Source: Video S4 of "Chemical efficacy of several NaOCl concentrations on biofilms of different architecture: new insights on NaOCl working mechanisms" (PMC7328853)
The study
The authors grow two-species oral biofilms (Streptococcus oralis J22 and Actinomyces naeslundii T14V-J1) of different architecture on saliva-coated hydroxyapatite discs, expose them to buffer or to 2, 5 or 10% sodium hypochlorite (NaOCl, a root canal irrigant), and examine how the biofilms respond.

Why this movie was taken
It is the 10% NaOCl member of a set of four flow recordings (buffer, 2, 5 and 10%). A four-day biofilm from a constant depth film fermenter (the dense type), on its disc in a parallel plate flow chamber, is imaged while 10% NaOCl enters at 3.33 mL per min; flow runs from right to left. Single panel: a label-free greyscale cross-section by optical coherence tomography; grey level is the tomography signal, with no stains or reporters. Field of view setting 4.5 mm; recording 60 s, playback stated as 2x; stated acquisition 0.4 image/s. No readable clock; the scale bar label is too small to read with certainty.

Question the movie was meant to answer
What, if anything, happens to the biofilm over time during slow flow of 10% NaOCl, and where in its depth?

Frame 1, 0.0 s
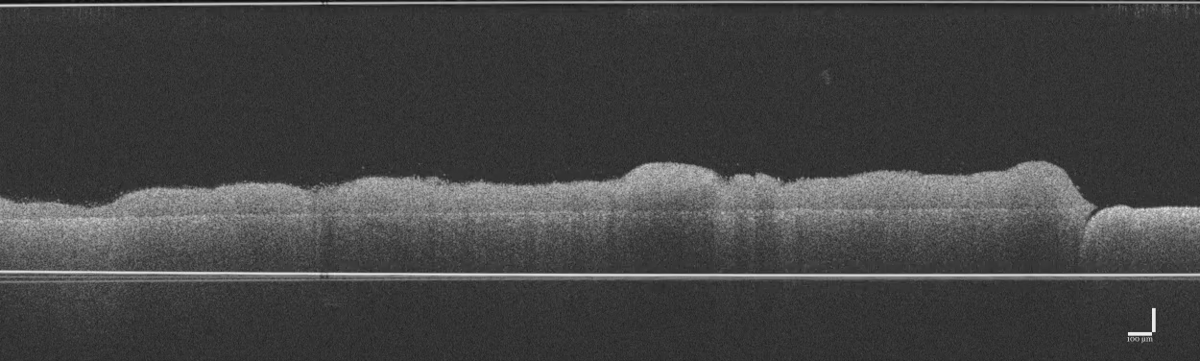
This is a dense oral community still holding together on its mineral support. *Streptococcus oralis*, an early tooth coloniser, and *Actinomyces naeslundii* are known to coaggregate through adhesin-receptor binding. They attach to the salivary proteins coating the hydroxyapatite and embed themselves in a hydrated matrix of polysaccharide, protein and extracellular DNA. Four days of growth in the constant depth fermenter, where scraping limits thickness, packs the cells tightly, so solutes should enter mainly by diffusion.

The experiment tests that barrier. Hypochlorite oxidises proteins and other organics, killing cells and loosening matrix, but is consumed as it reacts, so penetration depends on how much arrives against how much biomass consumes it. Those reactions can also release gas.

At the start, the biofilm forms a continuous, scattering layer with low mounds, probably resting on the faint horizontal interface that I take to be the disc surface. The deeper signal fades beneath the tallest central mound, probably because the overlying biomass attenuates the light, so darkness there need not mean missing cells. The community shows no obvious bubbles, detachment or hollowing; the notch near the upstream end may be the disc margin. One frame cannot show whether hypochlorite has already arrived, nor whether the cells are alive.

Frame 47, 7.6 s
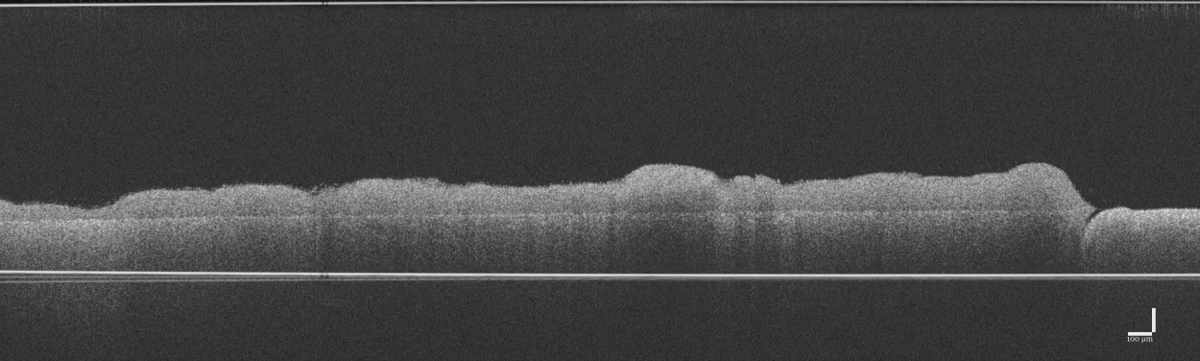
The attached community is holding its structure, with no visible response to hypochlorite yet. Its mounds, clefts, height and scattering persist through the interval. The layer sinks very slightly in the image during the first 6 s, but the disc and its bare holder sink equally while the chamber roof stays put, so the biofilm is not thinning. The cohesive matrix therefore withstands this slow flow, and no bubbles, swelling or hollowing reveal a reaction at any depth.

What does move is loose material: an irregular clump passes above the downstream biofilm at 1.3 s, and a smaller one at 3.8 s. Their grainy scattering suggests bacterial aggregates, probably shed upstream or outside this plane, because the biofilm below shows no matching gap. Flow alone could carry such fragments, so they are not evidence of oxidation.

Either little hypochlorite has arrived, or the outermost cells and matrix are consuming it without yet losing enough structure to alter scattering. Cells could already be dying, since killing need not change this signal.

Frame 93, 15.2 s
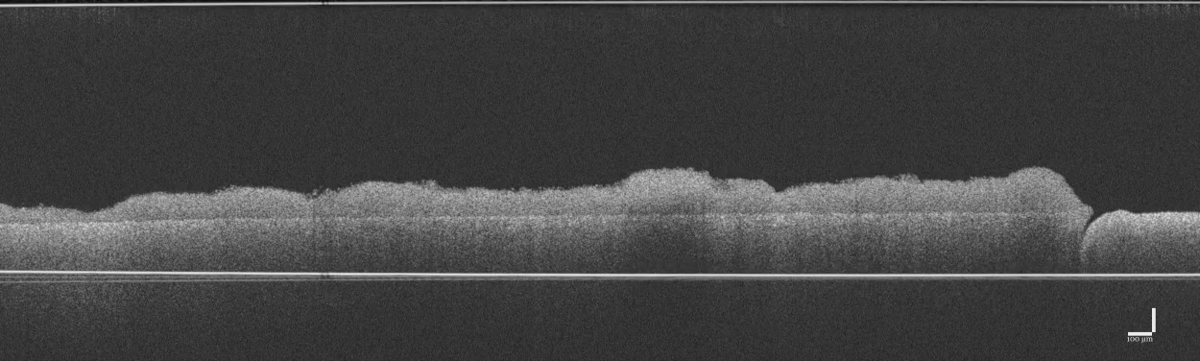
The biofilm has begun to respond, at its flow-facing surface and in how much light it lets through, so hypochlorite has probably arrived. Until about 10.4 s nothing changes. Then the disc appears to sink by roughly a tenth of the biofilm's height until 13.9 s. The bare holder at the upstream end leads and sinks most, while the chamber roof stays still. Denser irrigant entering from upstream would lengthen the light path this way, although slight movement of the disc could too.

By 13.9 s the small lumps beside the central mound are changing, and by 15.2 s they have merged into one ragged shelf, closing some of the gaps between them. The mound's smooth crest turns grainy and the upstream margin becomes more rounded. Oxidised matrix probably loosens and swells where fresh oxidant meets it first, though tissue shifting through the imaging plane could contribute.

Loss is slight: corrected for the sinking, the layer is only a few per cent lower. The disc beneath it brightens and the shadow streaks blur, so the overlying biomass is attenuating less light. Early loosening or irrigant matching the cells' refractive index could do this, but neither gives its depth. Isolated aggregates pass at 10.1 and 12.7 s and remain weak evidence of attack. No distinct bubbles are visible.

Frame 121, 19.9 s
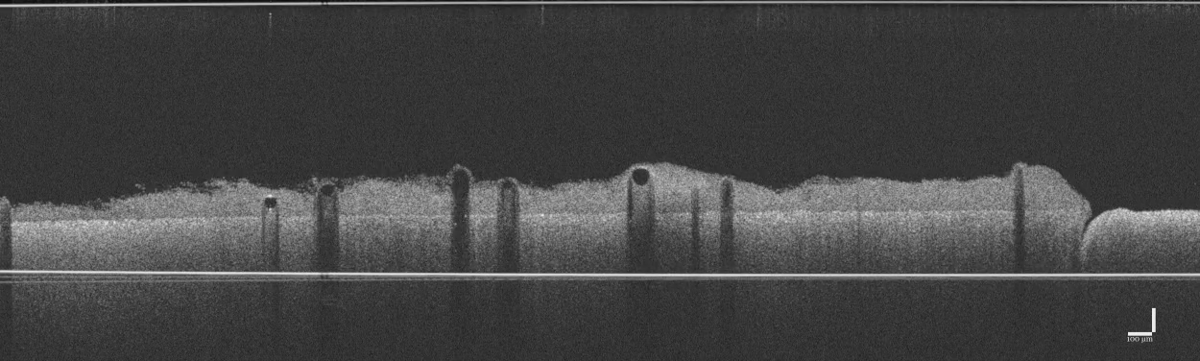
The biofilm is now reacting vigorously enough to produce gas, implying that hypochlorite has entered the layer. The first shadow appears at the downstream edge by 16.1 s, and bubbles then arise along the whole length within about four seconds, without an orderly upstream-to-downstream wave. Oxidation of proteins and other organics is the likely gas source, though its composition is unknown.

The matrix still has enough cohesion to trap gas: a bubble inside the central mound enlarges in place from 17.6 s, and others dome the surface. Most lie in the upper biofilm, but one sits close to the basal interface. Bubbles near both ends come and go, probably escaping or leaving the plane. The dark columns are optical shadows, not channels.

Downstream, the surface frays into loose clumps from 18.4 s, so detachment has probably begun, without clear overall thinning. The mound's broad shadow fades, suggesting its cells and matrix scatter less, probably through dissolution or swelling.

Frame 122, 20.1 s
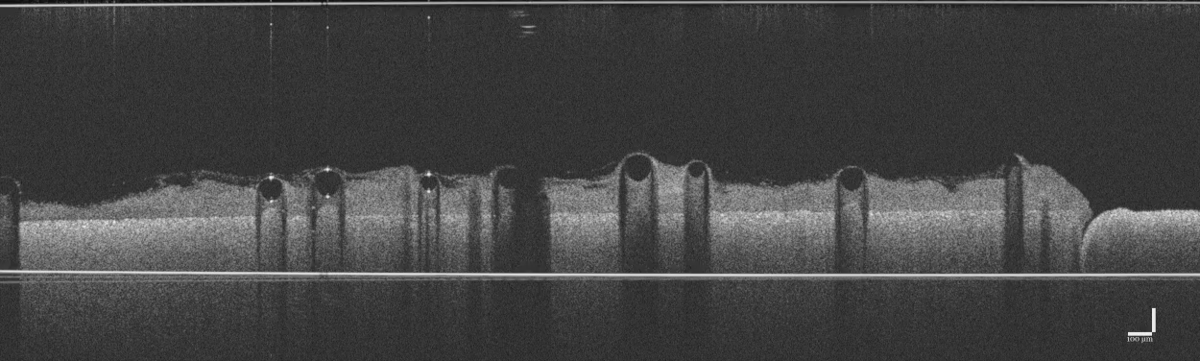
The biofilm is now both holding and releasing gas, and its surface layer is separating, but this state was not reached in 0.2 s. The recording jumps here: bubbles, surface and scattering all change together, so an unrecorded interval of unknown length lies between the two images. No rate can be read across it.

On the far side of the gap, the bubble in the central mound is larger and its cover bulges into the flow, which shows that the matrix still stretches. Two downstream bubbles are also larger, and the smaller one now lies nearer the surface, having probably expanded upward through softened matrix. A new bubble sits upstream of the mound, while the tall dome downstream of it is gone from this plane. A free bubble hangs beneath the chamber roof, so gas has probably already vented. Its shadow hides part of a large bubble below, which therefore need not be ruptured.

The whole layer scatters less than before, suggesting that cells and matrix are dissolving or taking up fluid while the height persists. Downstream, thin strips of matrix lie above dark gaps, consistent with gas or fluid peeling off an oxidised outer skin. The basal interface remains in place, with no clear detachment from the disc.

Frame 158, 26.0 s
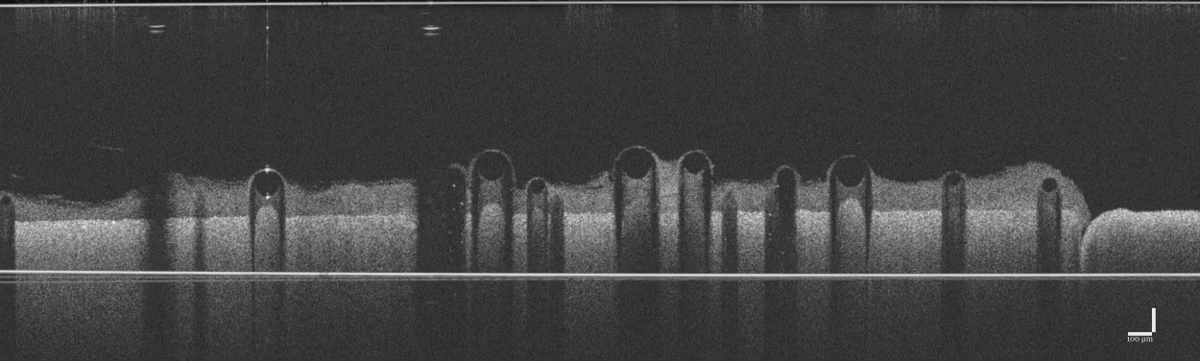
The biofilm is now releasing gas as well as trapping it, and losing its loosened surface. Bubbles in and beside the central mound and farther upstream enlarge within stretched matrix, while new ones form upstream. Continuing gas production implies that hypochlorite still finds organic material to oxidise. One downstream bubble rises through the surface at 21.7 s and is gone by 22.0 s, so it vented. The upstream lip disappears between 23.0 and 24.0 s as a small bubble leaves it.

Free bubbles collect beneath the chamber roof, where paired reflections align with dark columns below. One drifts downstream and lodges there from about 20.3 s, so the fixed dark column beneath it is its shadow and hides the biofilm rather than marking a hole.

The layer loses about a fifth of its scattering in these 6 s while its average height hardly changes. Cells and matrix are therefore probably dissolving or hydrating through much of the depth before they are removed. Local thinning is modest, beside the mound and upstream of it; ragged strips persist farther downstream, and fragments in the fluid at 26.0 s are consistent with surface shedding. The base remains attached; its apparent arches beneath bubbles are probably refraction through gas.

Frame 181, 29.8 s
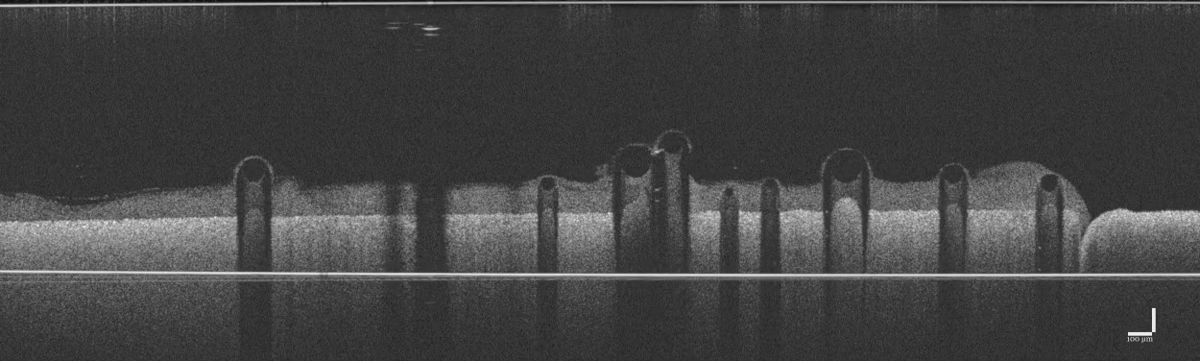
The biofilm has entered a cycle of filling with gas, venting and refilling, so hypochlorite is probably still finding organic material to oxidise. A large bubble downstream of the central mound is gone by 26.5 s and its smaller neighbour by 28.5 s, when a free bubble appears beneath the roof above that spot. Another bubble beside them then enlarges. Farther downstream, a small bubble swells, drifts with the flow and at 29.3 s hangs free in the fluid above the surface, so detachment into the stream is seen here rather than inferred.

Venting leaves no open crater, so the softened matrix probably slumps closed, although tissue from outside the plane could also fill in. The base looks flat again where bubbles have left, supporting refraction as the cause of the arches.

In the central mound, the upstream bubble rises and shifts toward its neighbour, squeezing the matrix between them into a thin wall; they have not merged. Downstream, thin strips still peel away and the layer thins locally. The attached layer keeps dimming, to roughly half its starting scattering near the surface, which suggests that what remains is less dense as well as thinner.

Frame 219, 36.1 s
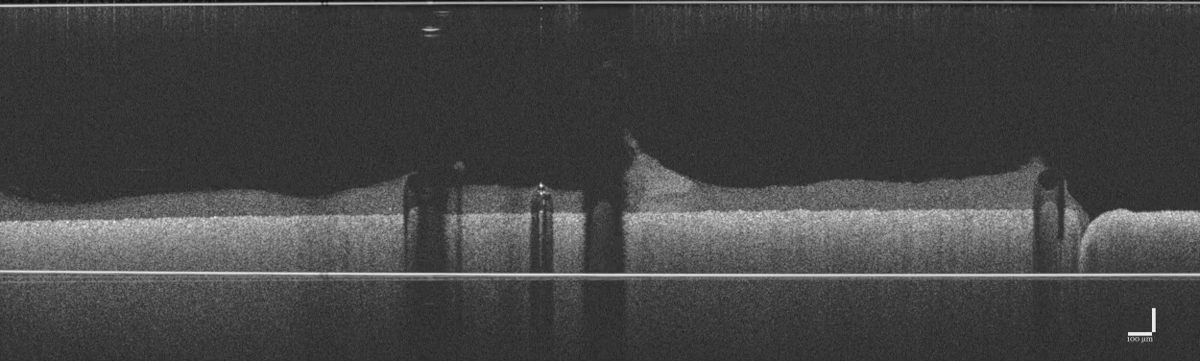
The biofilm is now losing gas faster than it traps it: roughly nine bubbles fall to a few. The farthest downstream bubble is gone by 30.8 s, and the large one upstream of the central mound swells until 32.0 s and is gone by 33.0 s. The layer there is left smooth and continuous, consistent with softened matrix closing again. Few new bubbles replace them, so refilling has slackened. Accessible organic material may be running low, or the weakened matrix may no longer hold gas. The layer's scattering also stops falling in this interval, although its height still declines.

The upper, upstream bubble of the mound's pair tears free at 29.9 s: its faint rim hangs in the fluid just downstream and its neighbour keeps its size, so the two did not fuse. The survivor stays lodged until about 35.5 s, then rises. By 36.1 s the mound's upstream flank ends in a drawn-out tip beneath a faint arc in the fluid, so the bubble is probably lifting off and stretching still-cohesive matrix. The shadow below hides whether tissue left with it.

The upstream shoulder has sunk, but a continuous basal layer remains on the disc wherever shadows do not hide it.

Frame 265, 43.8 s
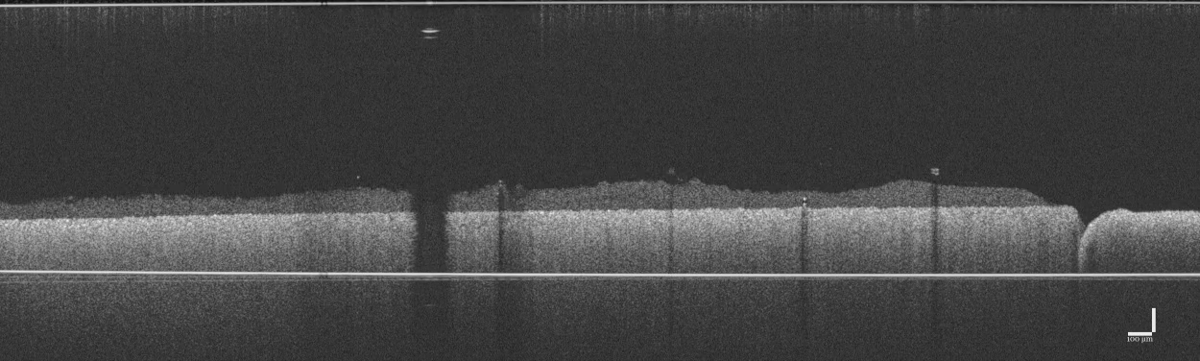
The biofilm is relaxing after its gas loss and then, in a later run, begins to creep with the flow. Once the large bubble has left, the drawn-out tip recoils within one image and the mound settles into a low dome, so softened matrix closes the gap and no crater reaches the disc. A strongly scattering cap rests on a fainter basal layer, suggesting two layers of different density or degree of oxidation. Thin sheets stream downstream above the surface at 36.5 s and again at 39.8 s, consistent with outer matrix peeling off.

The recording jumps again at 40.0 s. After it, the cap, the upstream bubble and much of the upstream shoulder are missing and the surface is grainier. How they went was not recorded, so neither peeling nor its speed can be read from this step.

From 40.0 to 43.8 s the shoulder's crest moves downstream, slowly at first and then faster, while the layer between it and the mound thins and the disc's upstream corner is left almost bare. The weakened matrix is therefore yielding to shear. A flap lifts farther downstream at 42.4 s. Tiny bright points with narrow shadows replace large bubbles, some near the base; these probable microbubbles suggest that gas still forms but is no longer trapped.

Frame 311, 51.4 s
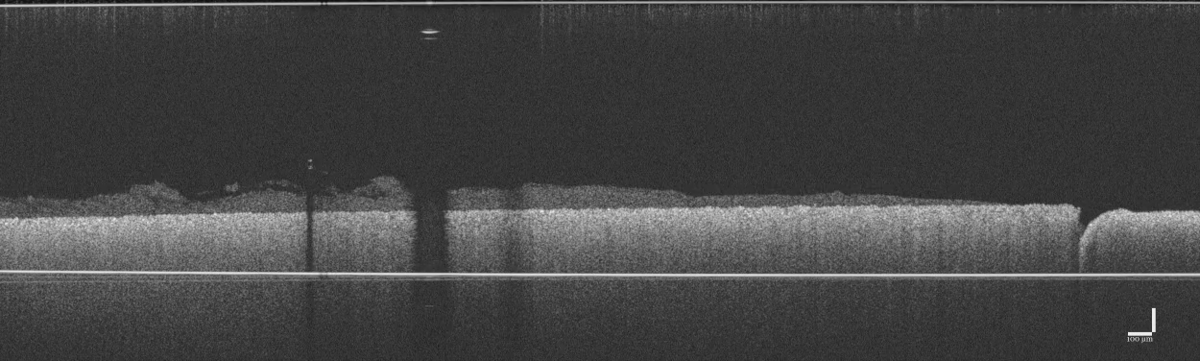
The biofilm is failing by shear: its softened upper layer is carried downstream over a thinner residue on the disc. The upstream hump speeds up as it goes. It nears the central region by about 48 s, passes over it and is downstream of it by 49.5 s, leaving a step behind. A second ridge follows the same path within about a second. The lower material beneath them stays nearly in place, so the layer is yielding internally rather than letting go as one sheet. Each ridge keeps its shape for a time, so some cohesion survives, but the accelerating, drawn-out motion looks more like viscous creep than the sliding of a rigid slab. Some gaps I thought had slumped closed may instead have been filled by arriving tissue.

Downstream, a lump lifts above a dark gap at 50.1 s, and arched strips stand off the surface by 51.4 s, consistent with peeling. Upstream, a low film remains, tapering to almost bare disc at the corner.

Microbubbles still appear, some near the base and some above the surface, so hypochlorite is probably still reacting. Whether the remaining film is firmly attached or resistant is unknown.

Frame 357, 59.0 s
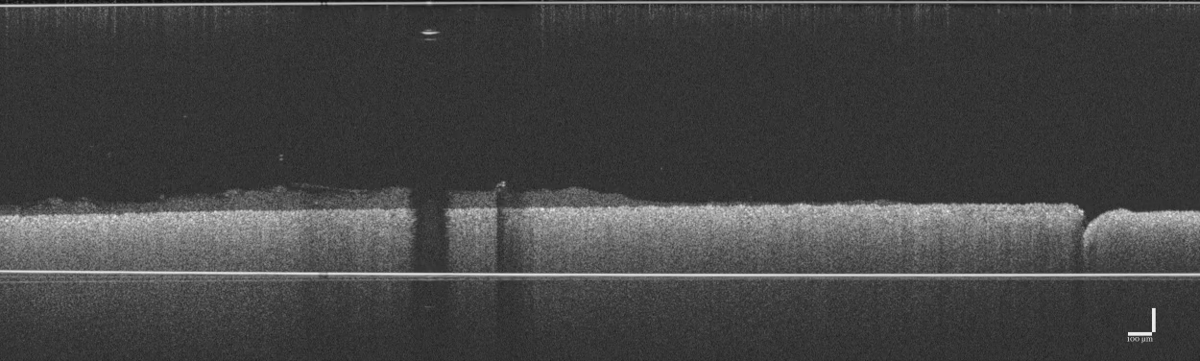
The biofilm is losing its basal residue as well as its upper layer, so even the deepest matrix is not holding here. The low upstream film shrinks along much of its length, and by about 56.5 s most of that part of the disc is nearly bare. This weakens my earlier picture of a thinner layer holding firmly to the support. No distinct flap or ridge leaves it, so dissolution or fine erosion is plausible, although slow creep could also clear it; the movie cannot separate chemistry from shear.

The thicker central slab still holds together, but it is not fixed. Its rear edge keeps retreating downstream through the interval, more slowly towards the end, perhaps because less height is exposed to the flow or some attachment remains. Ridges leave its front one after another and speed up as they pass downstream. There the lumps and arched strips give way to a lower, still changing layer, consistent with pieces being carried off.

Microbubble shadows begin near the base at 52.7 and 53.9 s, while other bubbles sit at or above the surface, so oxidation probably continues through the remaining depth. Structural removal is incomplete, and whether the remaining cells survive cannot be read here.

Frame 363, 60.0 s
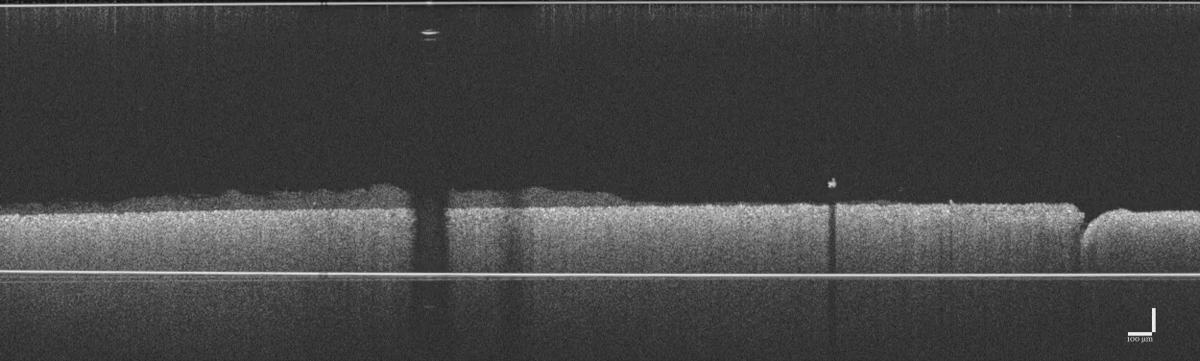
The biofilm ends the recording still failing by transport and surface loss: the weakened matrix in the central and downstream layer keeps creeping with the flow. The central slab's rear edge retreats slightly further downstream, and the low crest on top of it travels visibly faster than that edge, so its upper matrix is shearing over what lies below. Farther downstream, surface lumps shift with the flow, and a thin strip standing off the surface is replaced by a rounded hump by 60.0 s. Tissue probably slides in as tissue leaves, so persistent local thickness does not prove firm attachment.

A small, strongly scattering body sits at the slab's surface at 59.0 s, then speeds downstream and rises by 59.3 s; it is probably a microbubble or a gas-bearing fragment, released there or arriving from upstream. Similar bodies appear over the nearly bare upstream disc from 59.5 s, and one is carried off by 60.0 s. Residual reaction there is possible, but they too may arrive from upstream.

Removal is advanced upstream but incomplete downstream when the recording stops; cell survival remains unknown.

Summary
The biofilm's packed cells and matrix hold their shape and scattering until about 10.4 s. Between 10.4 and 15.2 s the irrigant probably arrives: the flow-facing surface roughens and the layer lets more light through to the disc. Gas bubbles then arise along the layer from 16.1 to 19.9 s. They stretch still-cohesive matrix, vent and refill until about 30 s, some seen floating free, while the outer surface peels downstream. Meanwhile the layer loses about half its scattering with far less change in height. By 36.1 s few large bubbles remain, probably because reactive material is running low or the weakened matrix no longer traps gas. From 40 to 60 s the upper layer creeps and then speeds downstream as ridges over a slower residue. The upstream film shrinks until the disc is nearly bare by about 56.5 s, while a creeping layer persists centrally and downstream. The recording jumps at 20.0 and 40.0 s, where time is missing. Gas from oxidation is the likely reading; a related study attributes such bubbles to carbon dioxide and chloroform compounds (PMC9325035). Composition was not measured here, and cell survival cannot be read from scattering.

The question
The movie answers this largely. The 10% NaOCl disrupts both structure and attachment: surface change comes first (15.2 s), then bubbles, mostly in the upper layer but one near the base (19.9 s), dimming (by 29.8 s), thinning (29.8 to 43.8 s), shear flow (43.8 to 51.4 s) and near-complete upstream removal (59.0 to 60.0 s). Average height ends at well under half its starting value. The effect therefore reaches full depth upstream, but removal is incomplete downstream. In the companion buffer run, height and scattering stay constant with no bubbles, so flow alone does not explain this. The movie does not show how deep hypochlorite has penetrated at each time, separate oxidation from shear or prove killing. Bubble shadows hide some depths, including one fixed column under a bubble lodged at the roof, and one plane cannot exclude sideways movement. The three joined runs mean that rates can be read only within a run, and real time per image is uncertain.

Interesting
1. The layer dims to roughly half its surface scattering by 29.8 s while much of its height remains, then stops dimming. The 2 and 5% companion runs dim too; buffer does not. Cells may lyse, or matrix may dissolve or hydrate, before removal, though irrigant matching the cells' refractive index could add to it. In related work the layer of lower grey level is the one that detaches easily (PMC7328852). Fairly sure of the dimming, unsure of its cause. Test: attenuation measured before, during and after rinsing back to buffer, alongside viability, protein and DNA assays.

2. The matrix domes over bubbles and closes after they leave, yet the 5% companion run clears most of its disc with few large bubbles in view. Gas may loosen tissue without being necessary for removal. Fairly sure of trapping, unsure of its contribution. Test: volumetric imaging comparing NaOCl with raised ambient pressure to suppress bubbles, and with inert gas bubbles.

3. The upper layer accelerates downstream over slower material, and biomass persists downstream while the upstream disc clears. Oxidation may turn the matrix from a solid into something that flows, with oxidant depletion or arriving tissue preserving the downstream end. Shear flow is likely; its cause is uncertain. Test: reverse the flow, stop it after exposure, and track embedded beads alongside local hypochlorite measurements.

